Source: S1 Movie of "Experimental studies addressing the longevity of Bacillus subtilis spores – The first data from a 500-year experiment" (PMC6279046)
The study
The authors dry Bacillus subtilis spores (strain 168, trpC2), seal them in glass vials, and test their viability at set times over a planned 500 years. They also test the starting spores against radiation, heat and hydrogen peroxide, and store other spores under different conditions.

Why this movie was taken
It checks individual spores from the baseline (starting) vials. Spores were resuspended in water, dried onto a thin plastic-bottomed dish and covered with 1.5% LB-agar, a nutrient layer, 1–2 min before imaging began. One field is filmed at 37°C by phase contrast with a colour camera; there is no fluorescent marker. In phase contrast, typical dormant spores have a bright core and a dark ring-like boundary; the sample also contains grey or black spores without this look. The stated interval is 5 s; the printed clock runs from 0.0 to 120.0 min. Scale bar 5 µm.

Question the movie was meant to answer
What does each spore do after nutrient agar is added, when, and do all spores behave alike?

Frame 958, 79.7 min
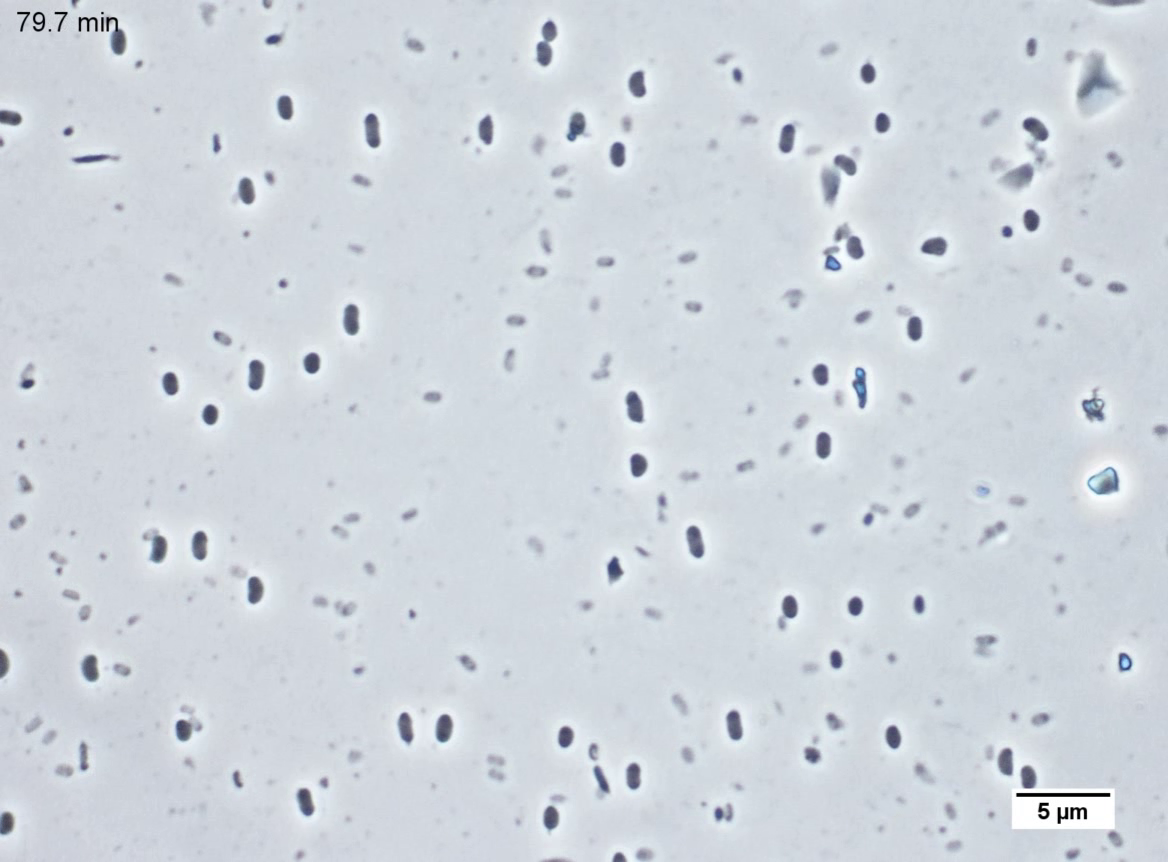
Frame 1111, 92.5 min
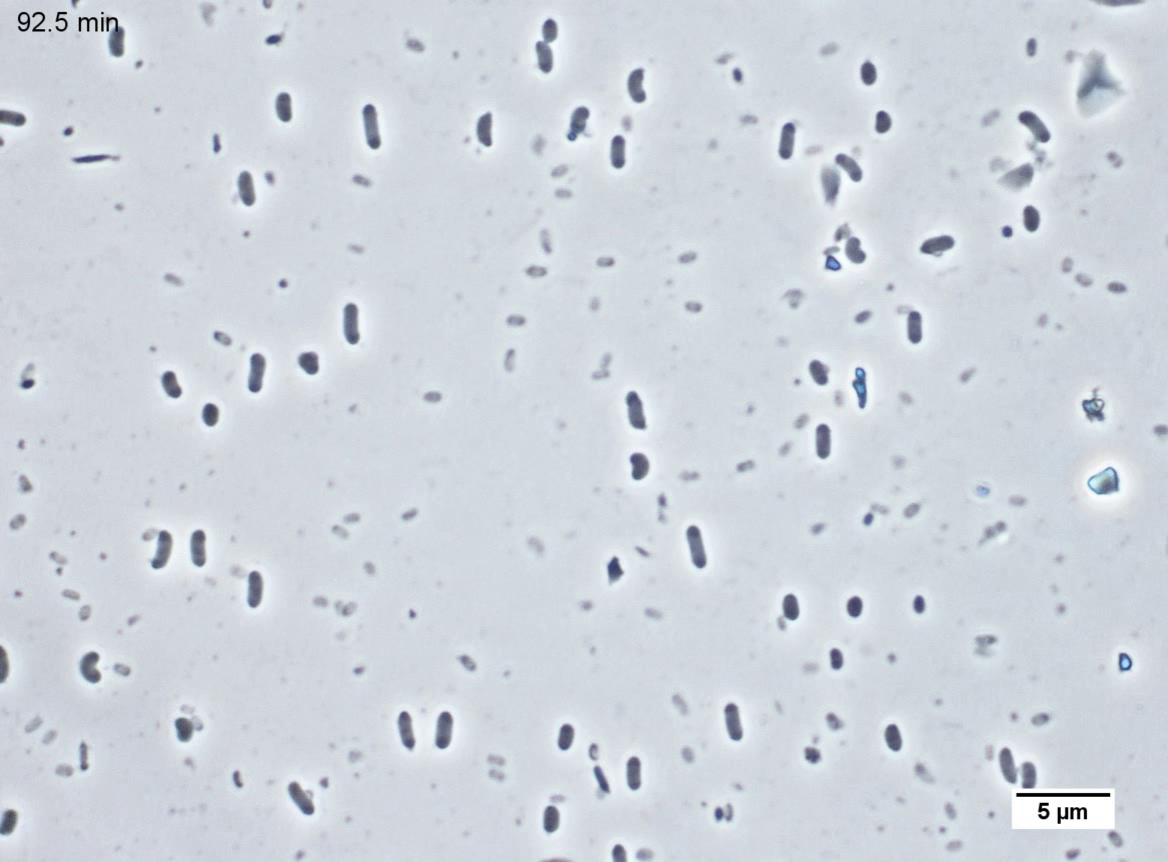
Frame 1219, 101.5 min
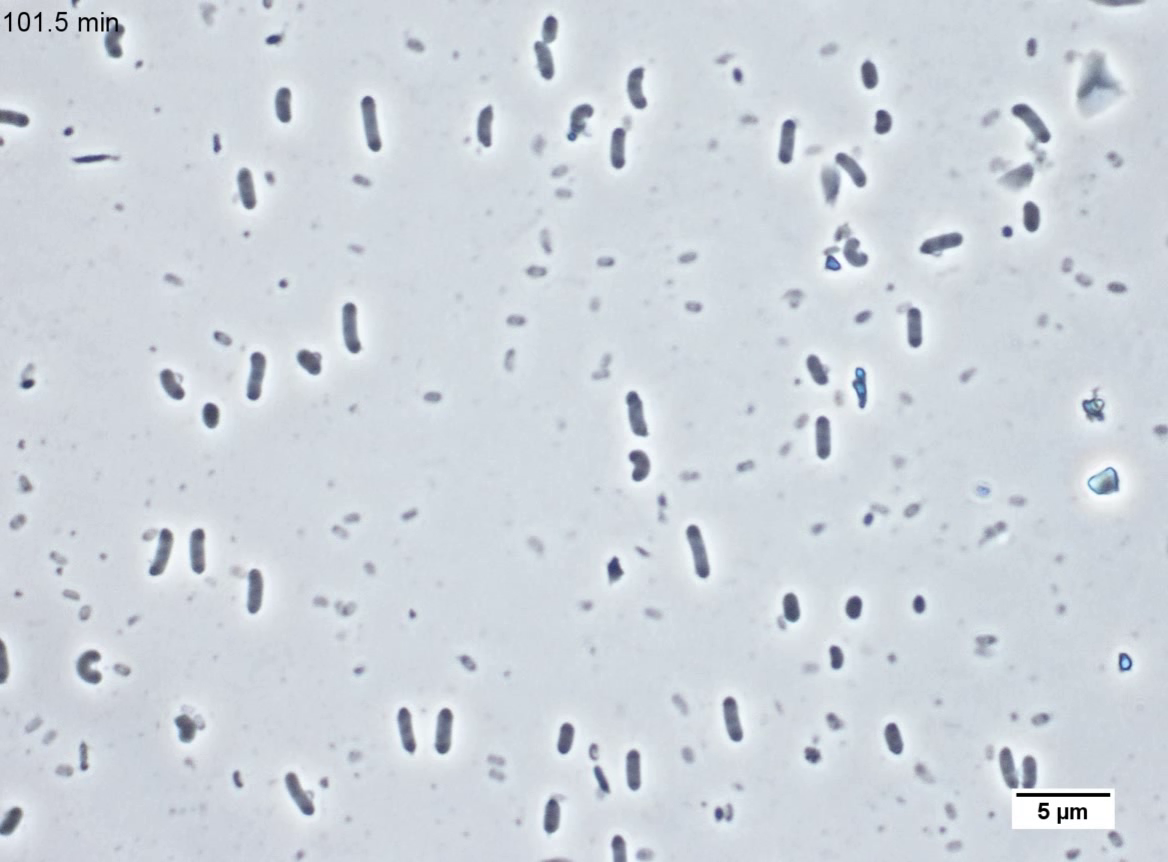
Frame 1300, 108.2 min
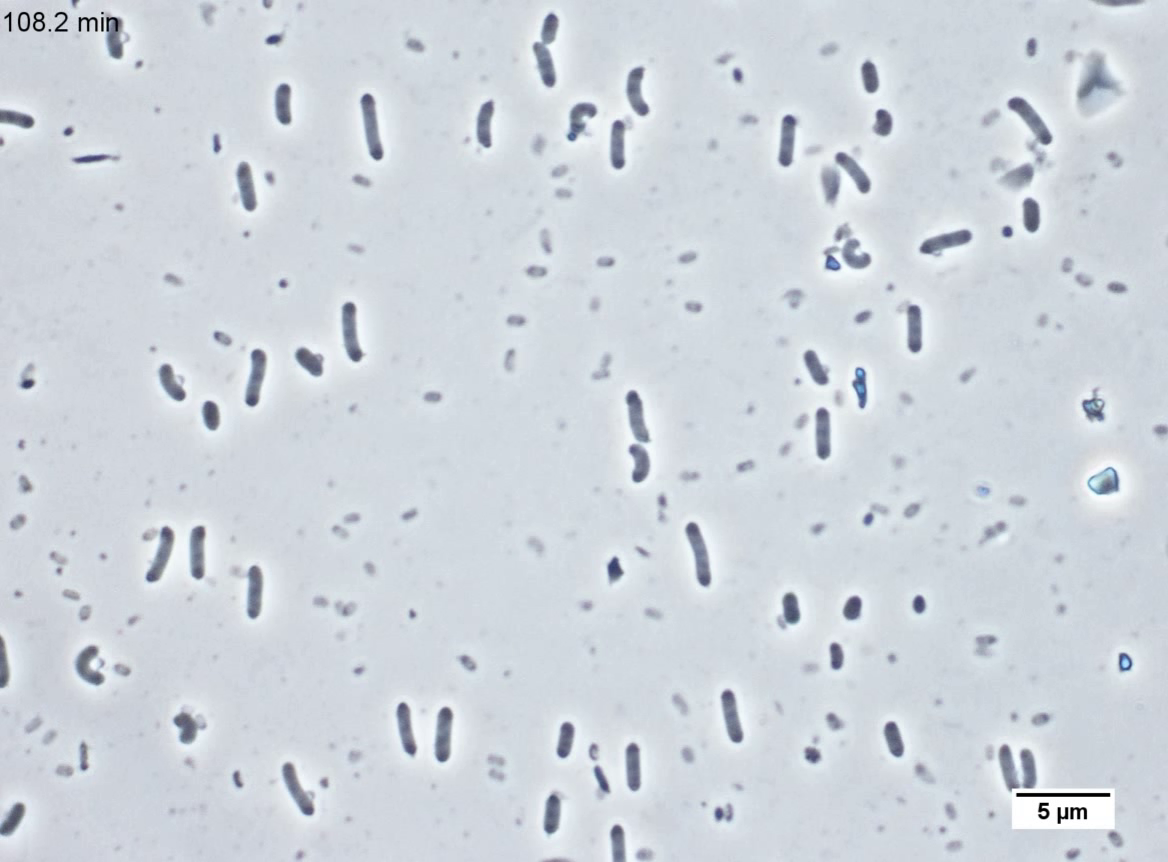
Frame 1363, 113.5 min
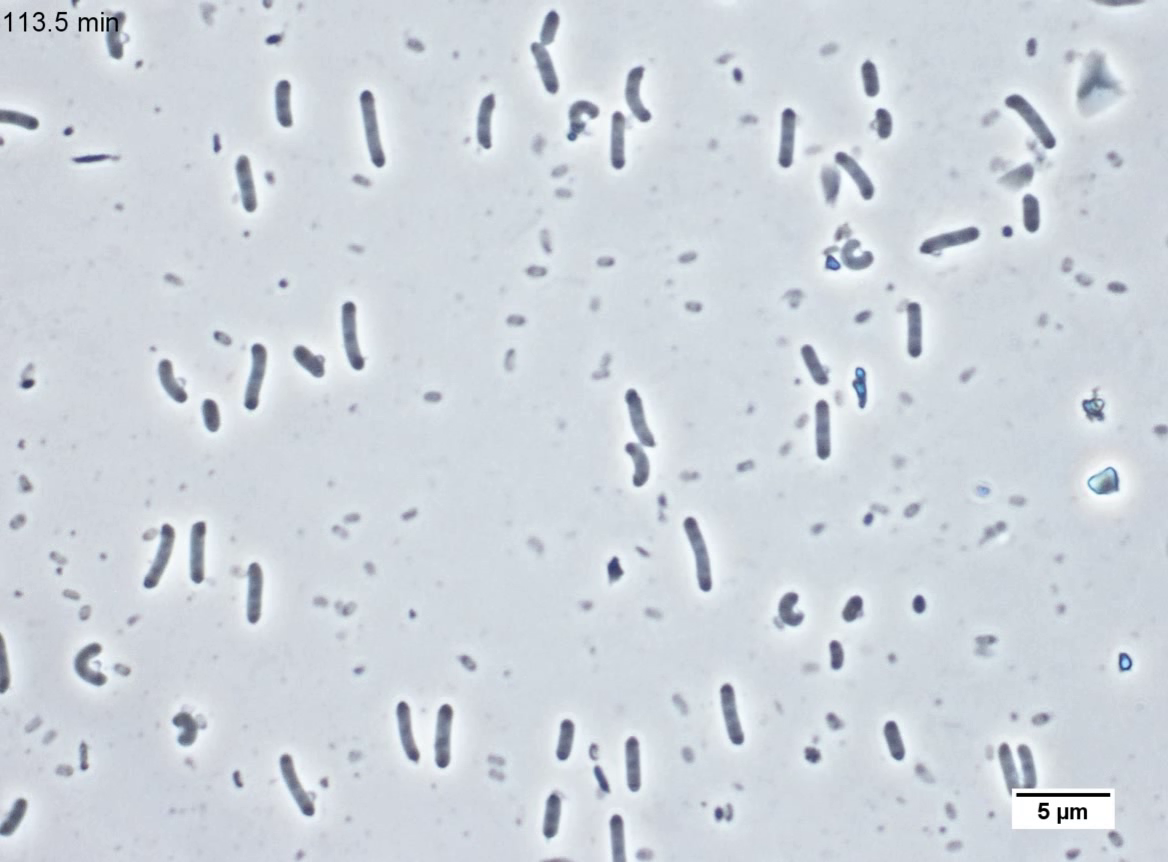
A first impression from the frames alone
Several rods keep one end fixed and advance almost only at the other. Seen: the flap-bearing left end of the crosswise cell barely moves from 65 to 120 min, while the opposite end travels about two spore lengths toward the dot. The debris-side rod holds its upper end and advances the lower one. The lower upright rod holds its lower end and advances the upper one. The free upright rod at the top extends about equally both ways. Known: B. subtilis inserts wall along the whole side wall, so a free rod should spread symmetrically. Inference: an opened coat stuck to the surface probably anchors one pole, making growth look unipolar. True one-ended wall insertion is a less likely alternative. The notes describe lengthening but not this asymmetry.

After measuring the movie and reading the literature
Newborn rods often grow with one end held
As Bacillus rods grow out of their spores, 15 of 37 keep one end nearly still and push out the other, most likely because that end is held in place, although what holds it is visible as an opened spore shell in only three of them.

What is missing comes first: nothing here labels wall or coat or measures force, so the cause of what follows is untested. The movement itself is clear.

A free rod adding wall along its side should push both ends out equally. Many of these rods do not. Stationary bodies drift by at most 0.3 px from frame 361 onward, while the crosswise cell advances 2.7 px at its flap end and 49.0 px at the other, the debris-side rod 2.5 and 44.8, and the lower upright rod 2.2 and 46.0. Across the field 15 of 37 rods make more than 85% of their advance at one end and 8 are nearly even. Advancing ends point up in 18 and down in 19, so drift or sliding agar cannot explain it.

Is wall added at one end? In one-sided rods the interior texture stretches in proportion to length, better than tip growth predicts in 13 of 14 and base growth in 14 of 14; simulated rods of each kind are separable. The texture is cytoplasm, so this is support, not proof. The favoured end also reversed in 6 of 37 rods. At six shifts, relative growth changed by 1.11-1.35, much like unshifted rods at the same times. Five of the 8 'even' rods are reversals rather than steady two-ended growth. However, none of the 15 strongly one-sided rods reversed. A held pole that can slip is the best reading, about 0.8.

What holds it? In id181 the shell opens at about 81 min and the lower end stays beside it; the id60 flap stays within 1 px while the far pole moves 39.8 px. The flap-bearing end was the slower in 6 of 6 rods, two of them near ties. But a flap is clear in only 3 of 15 strongly one-sided rods, flap rods are no more one-sided than others (p = 0.46), and the id181 flap moved more than its held pole. Debris contact (4 of 8) and pole points (3 of 7) predict nothing. The coat is therefore a credible holder only where a flap is seen; elsewhere direct sticking or friction is at least as likely.

The paper says only that spores grew out; Fig 2 and S2 Fig do not track poles. One-pole holding is known in E. coli and P. aeruginosa (PMC5856753). New here are its frequency in rods leaving spores, the reversals and the flap link. I call it a modest new case of a known kind.

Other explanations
(a) One-ended wall insertion, about 0.08. Against: texture stretch in 13 of 14 rods, reversal in 6 of 37, known side-wall growth. Not closed: texture is cytoplasm, which may scale with length wherever wall enters; id97 fits tip growth as well (0.89 vs 0.87); none of the 15 strongly one-sided rods reversed.
(b) Direct sticking of the cell, or uneven friction in the agar-plastic gap, without coat: about 0.5 as the main holder. For: 12 of 15 strongly one-sided rods show no clear flap, no common direction (18 up, 19 down), partial holds. Against: flap end slower in 6 of 6. No test separates it from coat too thin to see.
(c) Debris, grey bodies or neighbours, about 0.1 in general: the touching end was slower in 4 of 8. id47 at the wedge fits; id57's debris-side end is the advancing one (22.9 vs 2.6 px).
(d) Drift or threshold artefact, <0.02: drift <=0.3 px against up to 53 px, opposite directions.

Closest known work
Nearest, opened: PMC5856753 (Duvernoy 2018). Isolated E. coli and P. aeruginosa under agarose elongate with a moving centre of mass because one pole adheres more (A = 0 to 0.5); reduced in adhesion mutants. Same: observable and proposed mechanism; half my asymmetry equals their index (mean |A| 0.25, n = 37; per-cell absolute values, not comparable directly with their mean). Left as new: the same behaviour in 15 of 37 B. subtilis rods leaving spores, reversal of end in 6 of 37, and a slower flap-bearing end in 6 of 6.
PMC3607599 (SporeTracker, passages opened): cell bursts out of the coat with a jump in area; no pole displacement in the passages matched.
PMC4178626 (coat architecture, passages opened): nothing relevant found.
PMC5467245, PMC6126333 (listing only, not opened): side-wall elongation. Ten searches found no report in outgrowing spores; older spore literature is poorly covered.

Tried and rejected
Against or uninformative: flap rods not more one-sided than the rest, p = 0.46; small pole points 3 of 7 and grey-body/debris contact 4 of 8 as predictors of the slower end; end darkness rho -0.27, p = 0.11, fixed end darker in 9 of 15; id97 does not separate tip from uniform growth; no reversal in any of the 15 strongly one-sided rods; id181 flap shifted more than its held pole. First flap tracking for id60 hit the 8 px search limit and was replaced by a tighter template. id15 dropped as a merged mask. The step in the id181 kymograph at 81 min is the cell swinging out of its shell. Flap scoring was done once, by me, and I had seen the id60 region earlier, so it was not fully blind.

